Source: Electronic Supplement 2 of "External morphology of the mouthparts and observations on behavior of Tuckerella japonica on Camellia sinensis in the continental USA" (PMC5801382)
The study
The authors examine the plant-feeding mite Tuckerella japonica on tea (Camellia sinensis) stems from a plantation near Charleston, South Carolina. They describe its external mouthparts by electron microscopy and observe its feeding, distribution and behavior on stems where the bark has split.

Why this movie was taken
It is one of the color videos made to assess the behavior of motile stages in situ, here an adult female and an immature of the same species. Specimens were filmed with a Hirox KH-7700 digital microscope (50-400x zoom). The colors are natural; there is no stain or fluorescent marker. The mite has ornate dorsal setae and long caudal setae (filaments). Single view with black side bars. The paper says female and immature interactions were recorded at 800 x 600 pixels and 15 frames per s; no clock or scale bar is visible in the frames supplied, and the playback speed of this file is not stated.

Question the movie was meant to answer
What do the female and the immature each do, if anything, when they are near one another?

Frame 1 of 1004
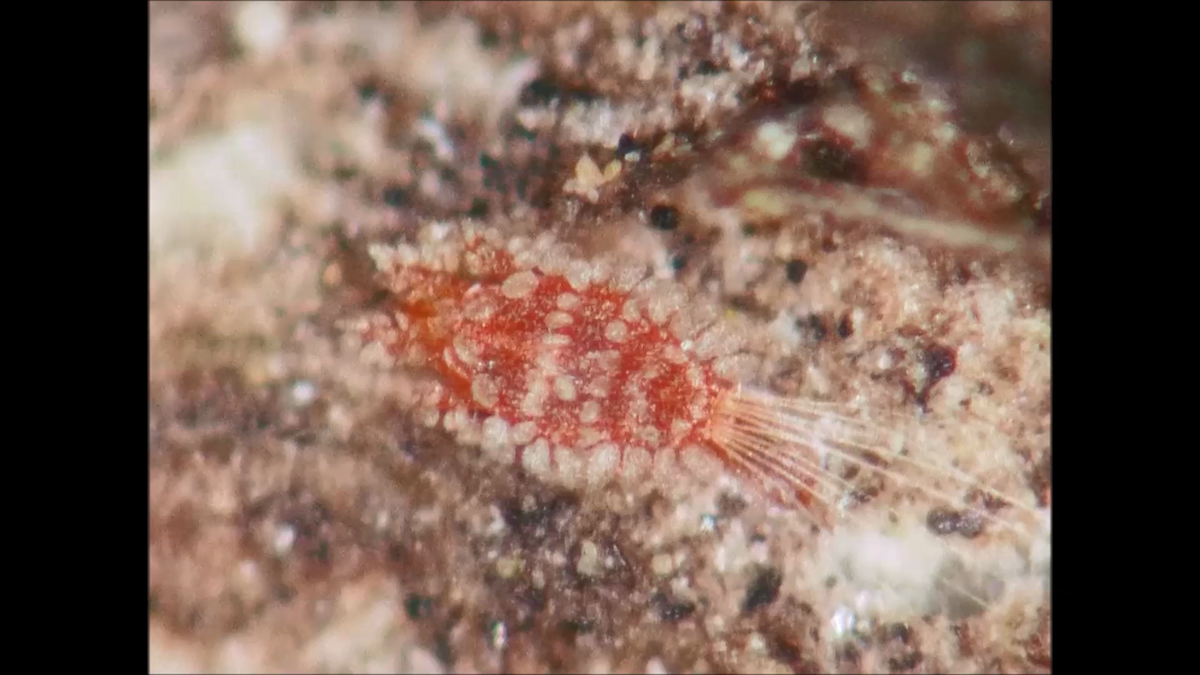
This is an adult female peacock mite, *Tuckerella japonica*, on the weathered bark of a tea stem, and she is probably laying an egg. Her long caudal setae trail in a loose fan, and beneath them a smooth reddish object with a rounded tip reaches out from under her rear. It carries none of the leaf-like setae that cover her back and margins, so it is not part of her body wall, and an egg pole is the best reading.

The paper's companion file supports this. It shows a female on the same bark with a reddish tip at the same spot behind her and a small, leggy, setae-covered immature beside her, yet its caption describes a female using her first two pairs of legs to pull away from an emerging egg. The two captions therefore seem to be exchanged, and the immature may play no part here. In other work on this species, adults, immatures and eggs share the shelter of split tea bark (PMC4925686), where the mites reach living cells with fine stylets (PMC5727145).

Her caudal setae lie low, with no sign of the raised posture used to lash. One frame cannot show whether the egg is still leaving her body or is already laid and only covered by her.

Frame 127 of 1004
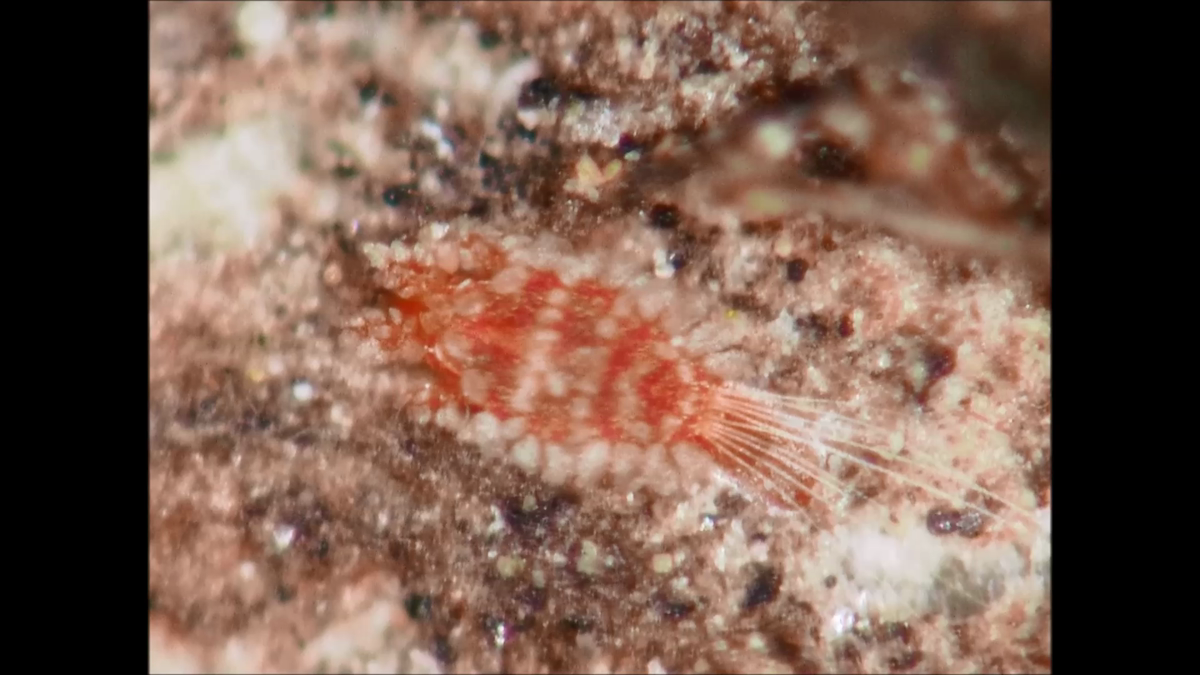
The female is already creeping forward, very slowly, by about 3% of her body length. Her back plates, marginal setae and tail base advance together against the fixed bark, and the foreleg tips gain only part of that distance. The softened look of her back is a focus change toward the bark and does not hide this movement.

The object under her caudal fan does not travel with her. Its rounded tip keeps its place on the bark, so it is resting on or stuck to the bark, as an egg pole would be once it touches down. A female whose egg is held by the bark can draw it out simply by walking off it, and a slow creep over gripping forelegs is what that would look like. She could equally be edging off an egg she has already laid.

The forelegs, clothed in pale setae, reach along the bark on either side of the low-held mouthpart region. Stylets pushed into the plant would not suit steady forward travel, so feeding is less likely than it first seems, although the mouthparts stay hidden. The caudal setae trail without a flick, and no immature is near.

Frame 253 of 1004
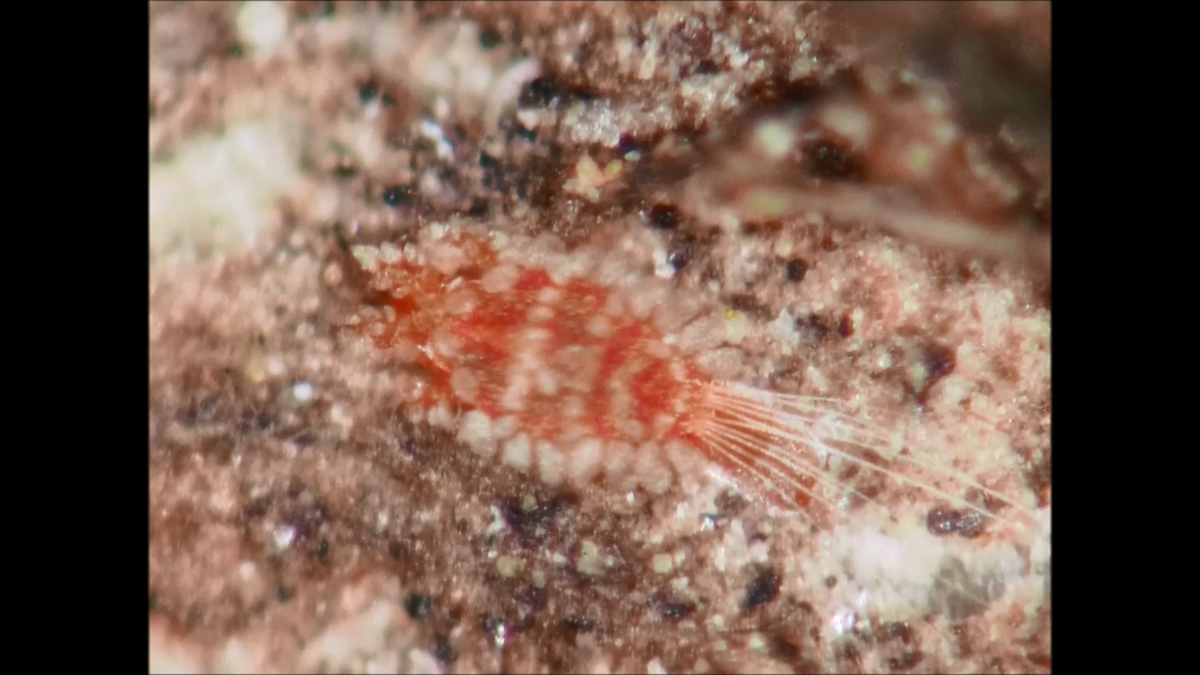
The female creeps another 3% or so of her body length forward, partly soon after the interval begins and again past its middle, with almost no movement between. Her back plates, marginal setae and tail base advance together while the bark holds its place, so this is locomotion and not a rocking of the body. Her left foreleg tip gains about half as much as the trunk, while the right is reset forward once.

The advance draws her tail base further off the reddish object, whose tip stays where it was on the bark. Short pulls separated by pauses would suit a female working an egg out of the genital opening, which lies on the underside of the hind body, with the bark holding the egg while her forelegs take the strain. The junction between egg and body is hidden, so she may instead be stepping off a finished egg.

The caudal setae ride along over the egg and trail with no lift or flick. No second mite can be seen, so nothing links the movement to a neighbour.

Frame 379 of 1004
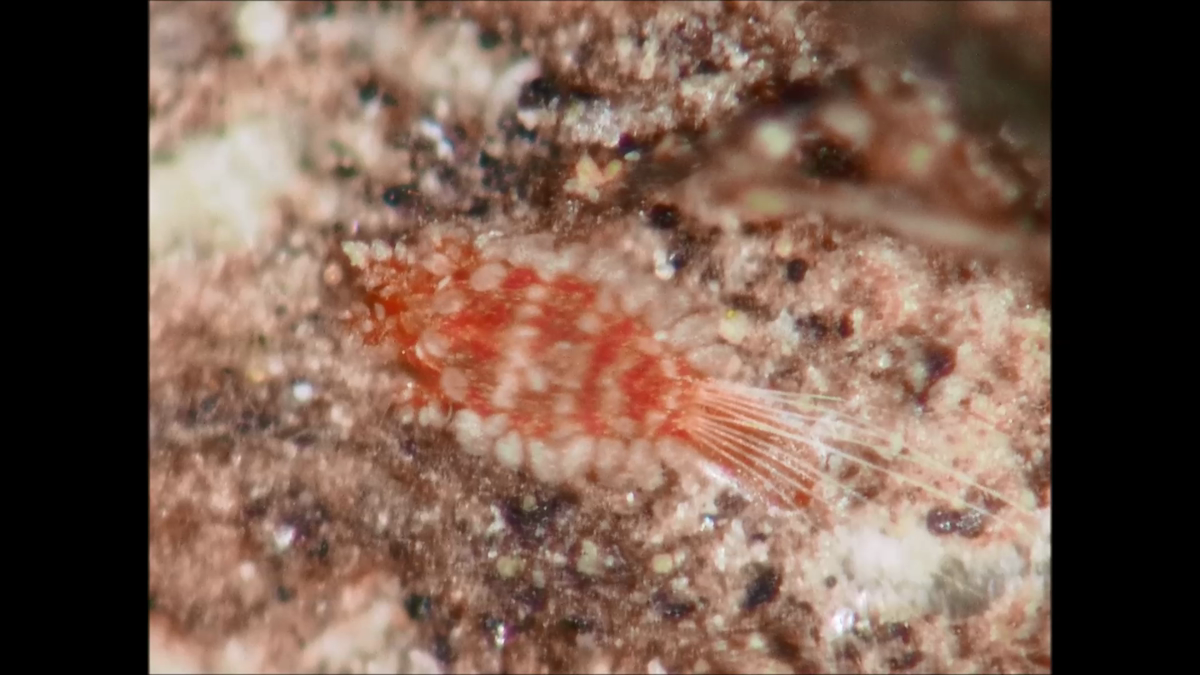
The female carries her body a further 3–4% of its length forward, mostly toward the end of the interval, and none of the earlier advance is lost. Back plates, marginal setae and tail base move together. The right foreleg resets its hold, and the left foreleg tip gains about half as much as the trunk, so she seems to be hauling her body up to her front feet.

The reddish object stays fixed on the bark, so each pull exposes a little more of it beneath the fan and lengthens the gap between its tip and her tail base. Its smooth surface and clean curved margin continue to favour an egg. A feeding mite resettling its mouthparts would have no need to keep gaining ground in one direction, so a female drawing away from an egg explains the movement better, although the opening it would come from is out of sight.

The caudal setae trail over the egg without a flick, and no neighbour is in view.

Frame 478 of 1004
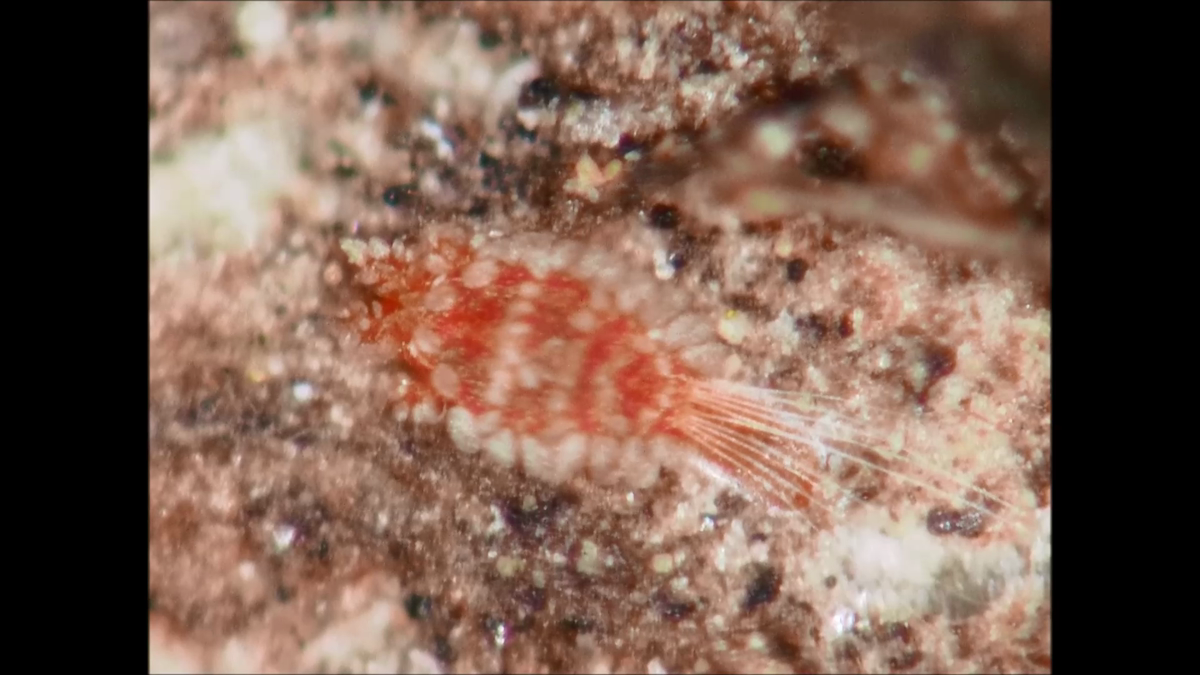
The female eases forward again by roughly 2–3% of her body length, with small gains spread through the interval. The trunk closes up on foreleg tips that hardly move, so the front legs are probably flexing and pulling her body toward their footholds.

Behind her, the reddish object keeps its place while the caudal setae slide over it. More of its smooth flank and pale rim now shows between the setae. It has no legs or leaf-like setae, which argues against an immature mite, and its position under a female's hind body is what an egg being laid would have. Pulling against front footholds would keep a steady, gentle tension on the egg, which may matter because a soft new eggshell could be torn by a sudden jerk; that is a guess.

The caudal setae are carried forward, still trailing, without a lash, and no neighbour appears.

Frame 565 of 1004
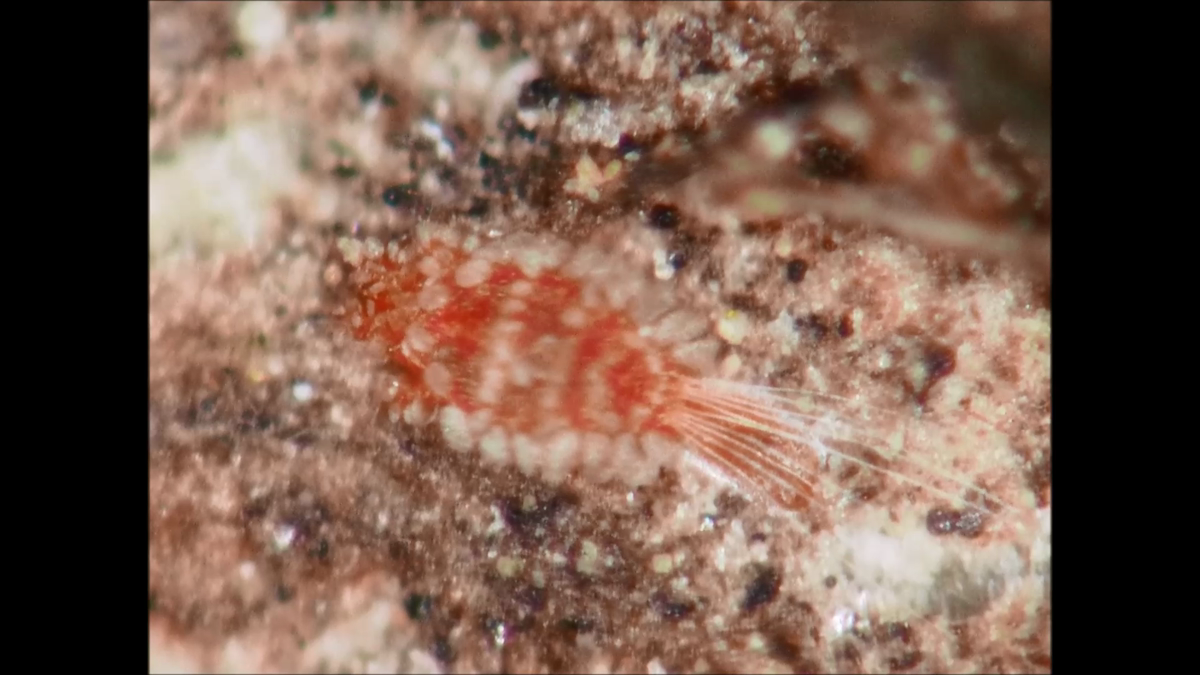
The female advances by about another 3% of her body length, most of it after a nearly still opening. Dorsal plates, marginal setae and tail base move together. The space between her forelegs closes and fills with orange, setae-bearing parts, as would happen when the trunk is drawn up to front feet that barely shift. The legs are probably folding at their joints, though I cannot tell leg from palp here.

A fully folded leg can pull no further, so she will need fresh footholds to keep drawing away. The egg stays fixed on the bark with its front part still under her rear, and the gap between its tip and her tail base has grown again. Her hind plates have also lost some sharpness since the early part of the movie while the bark has not, so the tail end may be starting to rise.

The caudal setae trail over the egg without a lash. No immature is near her head or tail, so this is not a social response.

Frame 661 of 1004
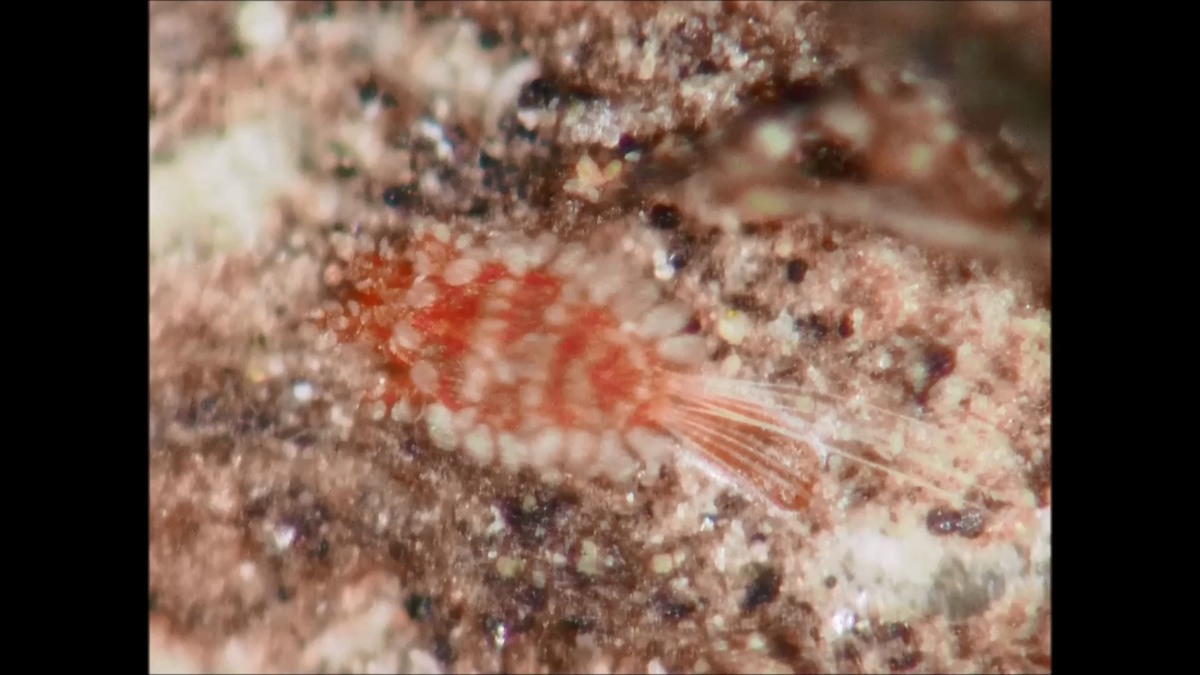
The female renews her footholds and then hauls again, gaining about 5% of her body length, the largest pull so far. Late in the interval her front limbs seem to reset one after another: pale setae spread on the right foreleg, then on a limb beside her left front margin, then on the left foreleg, which reaches beyond the head. The trunk follows with its biggest gain at the end. Reach first, trunk second is how a mite whose front legs do the pulling would work, and it fits the caption's description of the first two pairs of legs drawing a female away from her egg.

The egg does not shift as she pulls, so it is probably stuck to the bark or wedged on its roughness. Her hind plates soften further while the bark beside them stays sharp, which suggests that her tail end is beginning to tilt up as the egg's thicker middle passes beneath it.

The caudal setae ride forward without lashing, and no neighbour is in view.

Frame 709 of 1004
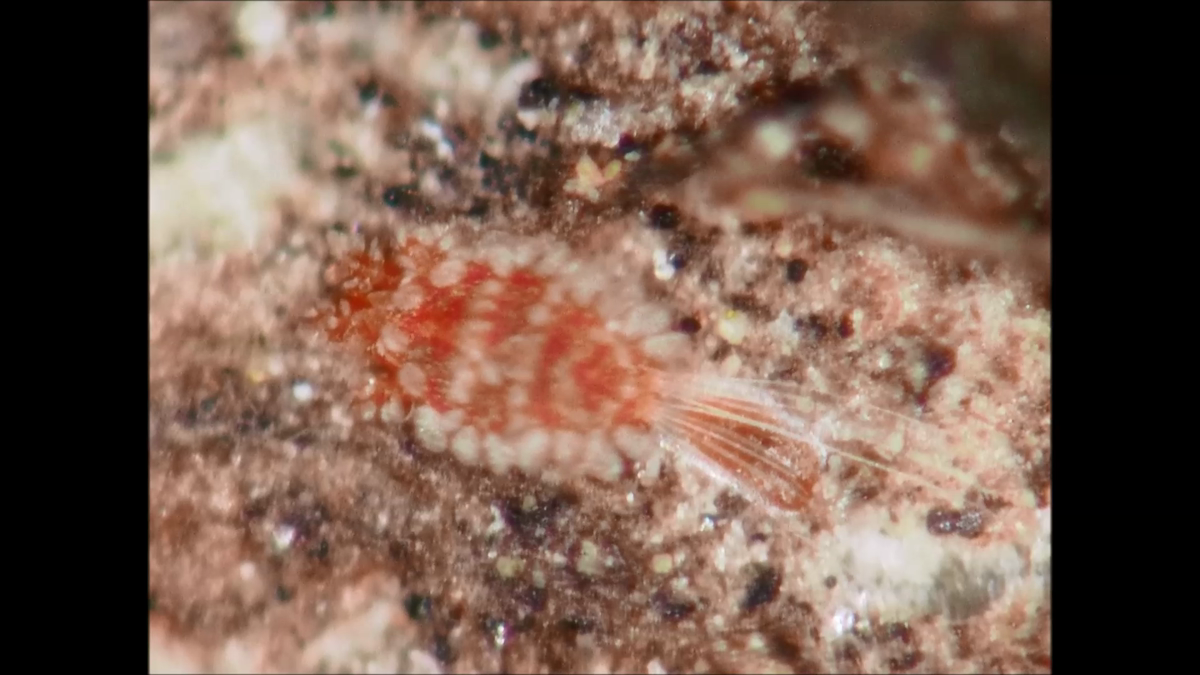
The female loads her new footholds and pulls her trunk up to them, gaining about 4% of her body length in half the number of frames the last pull took. Back plates, marginal setae and tail base advance together while the foreleg tips gain much less, so flexing front legs are probably doing most of the work, perhaps with a push from hidden hind legs.

The tail base has now drawn almost to the front end of the egg. The egg keeps its place on the bark and shows as a long, smooth oval with a pale rim, covered only by the caudal setae. It has no legs and nothing like the setae of an immature. Most of it clearly lies outside the female, while any remaining hold would be under the very end of her body, near where the genital opening lies.

The trailing caudal setae do not lash. With an egg and not a mite behind her, there is no neighbour for them to be used against.

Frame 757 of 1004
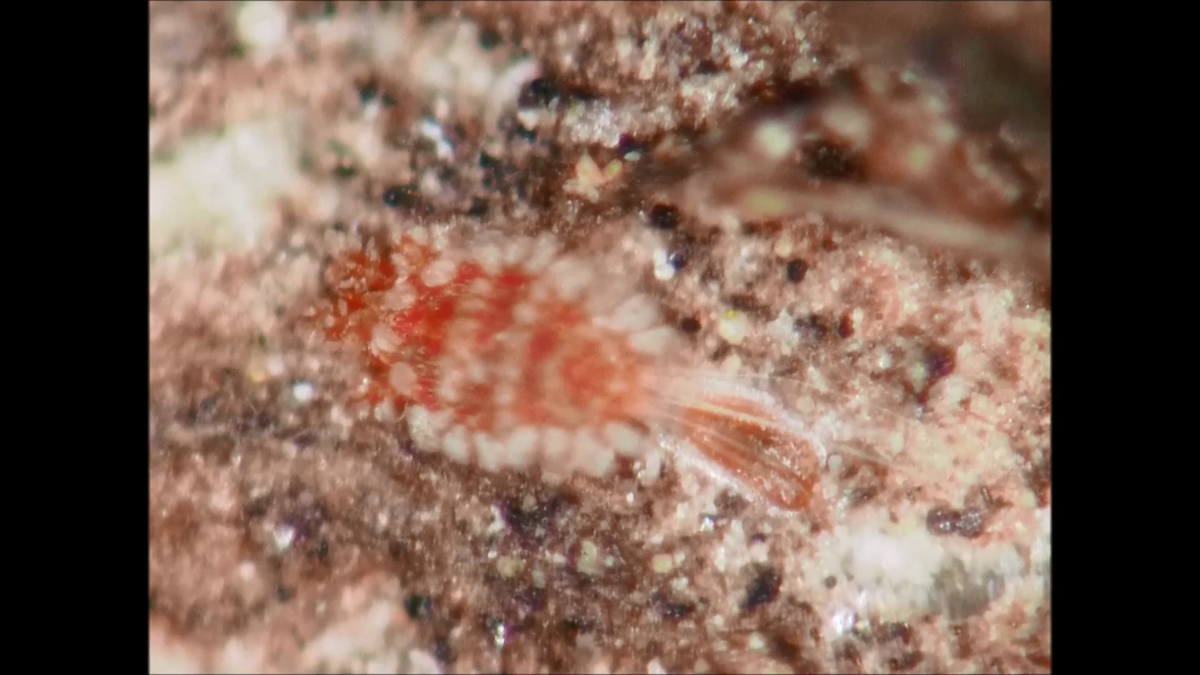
The female's rear is now plainly rising as it passes the front end of the egg. She gains only about 3% of her body length, while the rear back plates and the long caudal setae blur and the outer setae fade from view. The bark beside them and her front plates stay about as sharp as before, so this is the hind body climbing toward the lens. The softening has been building over several earlier pulls, which suits a gradual lift better than a sudden reaction.

Raising the hind end would free the underside, where the genital opening lies, from the egg's upper surface. Straightening hind legs could produce the lift while the front legs hold. The egg is stout enough that she may also simply be riding up over it. A defensive raising of the caudal setae would look similar at first, but no intruder is near and none of them is whipped.

The egg holds its place beneath the fading setae and is almost uncovered.

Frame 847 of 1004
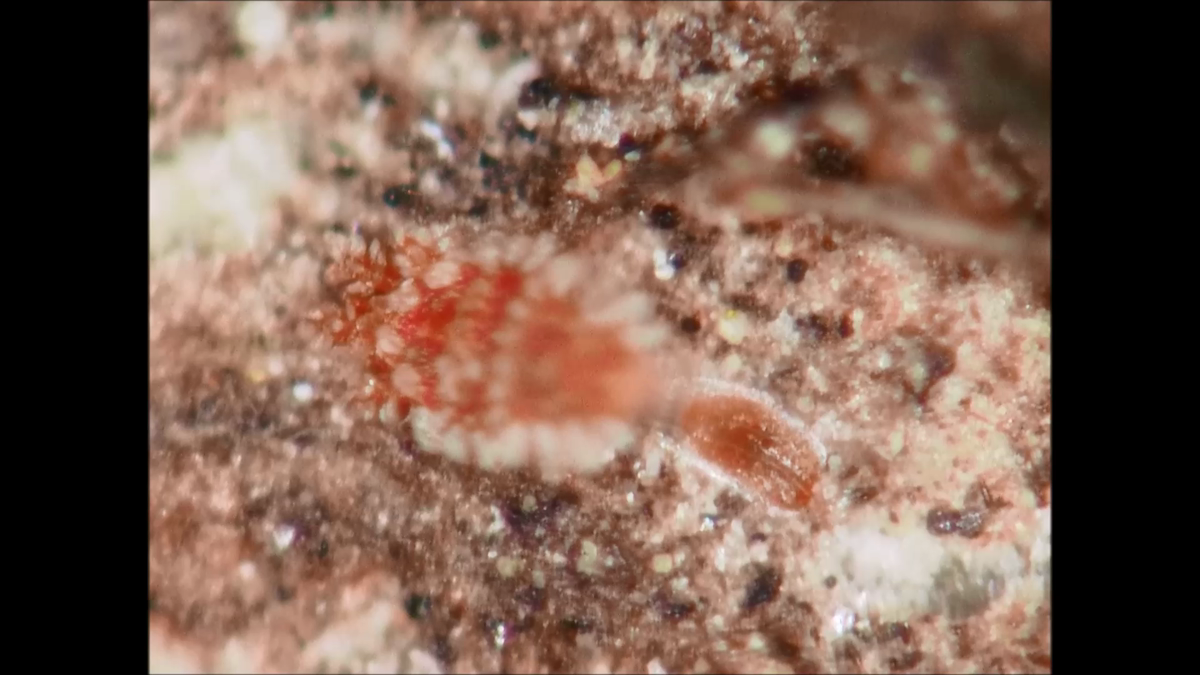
The female stops pulling forward and instead tips her hind body up, and the front end of the egg comes into view. Her front plates gain no ground, the distance from front plates to tail shortens, and the blur deepens over the rear, so she is pitching nose-down about her planted forelegs. The caudal setae, carried up with the tail, fade until almost none can be traced.

The oval is now nearly complete: smooth, rounded at the end nearest her, glossy, with a lengthwise furrow toward the far end and a pale rim where it meets the bark. With no legs or setae and a length of roughly half her own body, it is best read as her egg. Lifting at this point probably slides the genital opening off the last of it, after which nothing would hold the two together. The moment of release is hidden under the blurred tail, so this is inference from position.

The slow lift is not a lash, and no other mite is present.

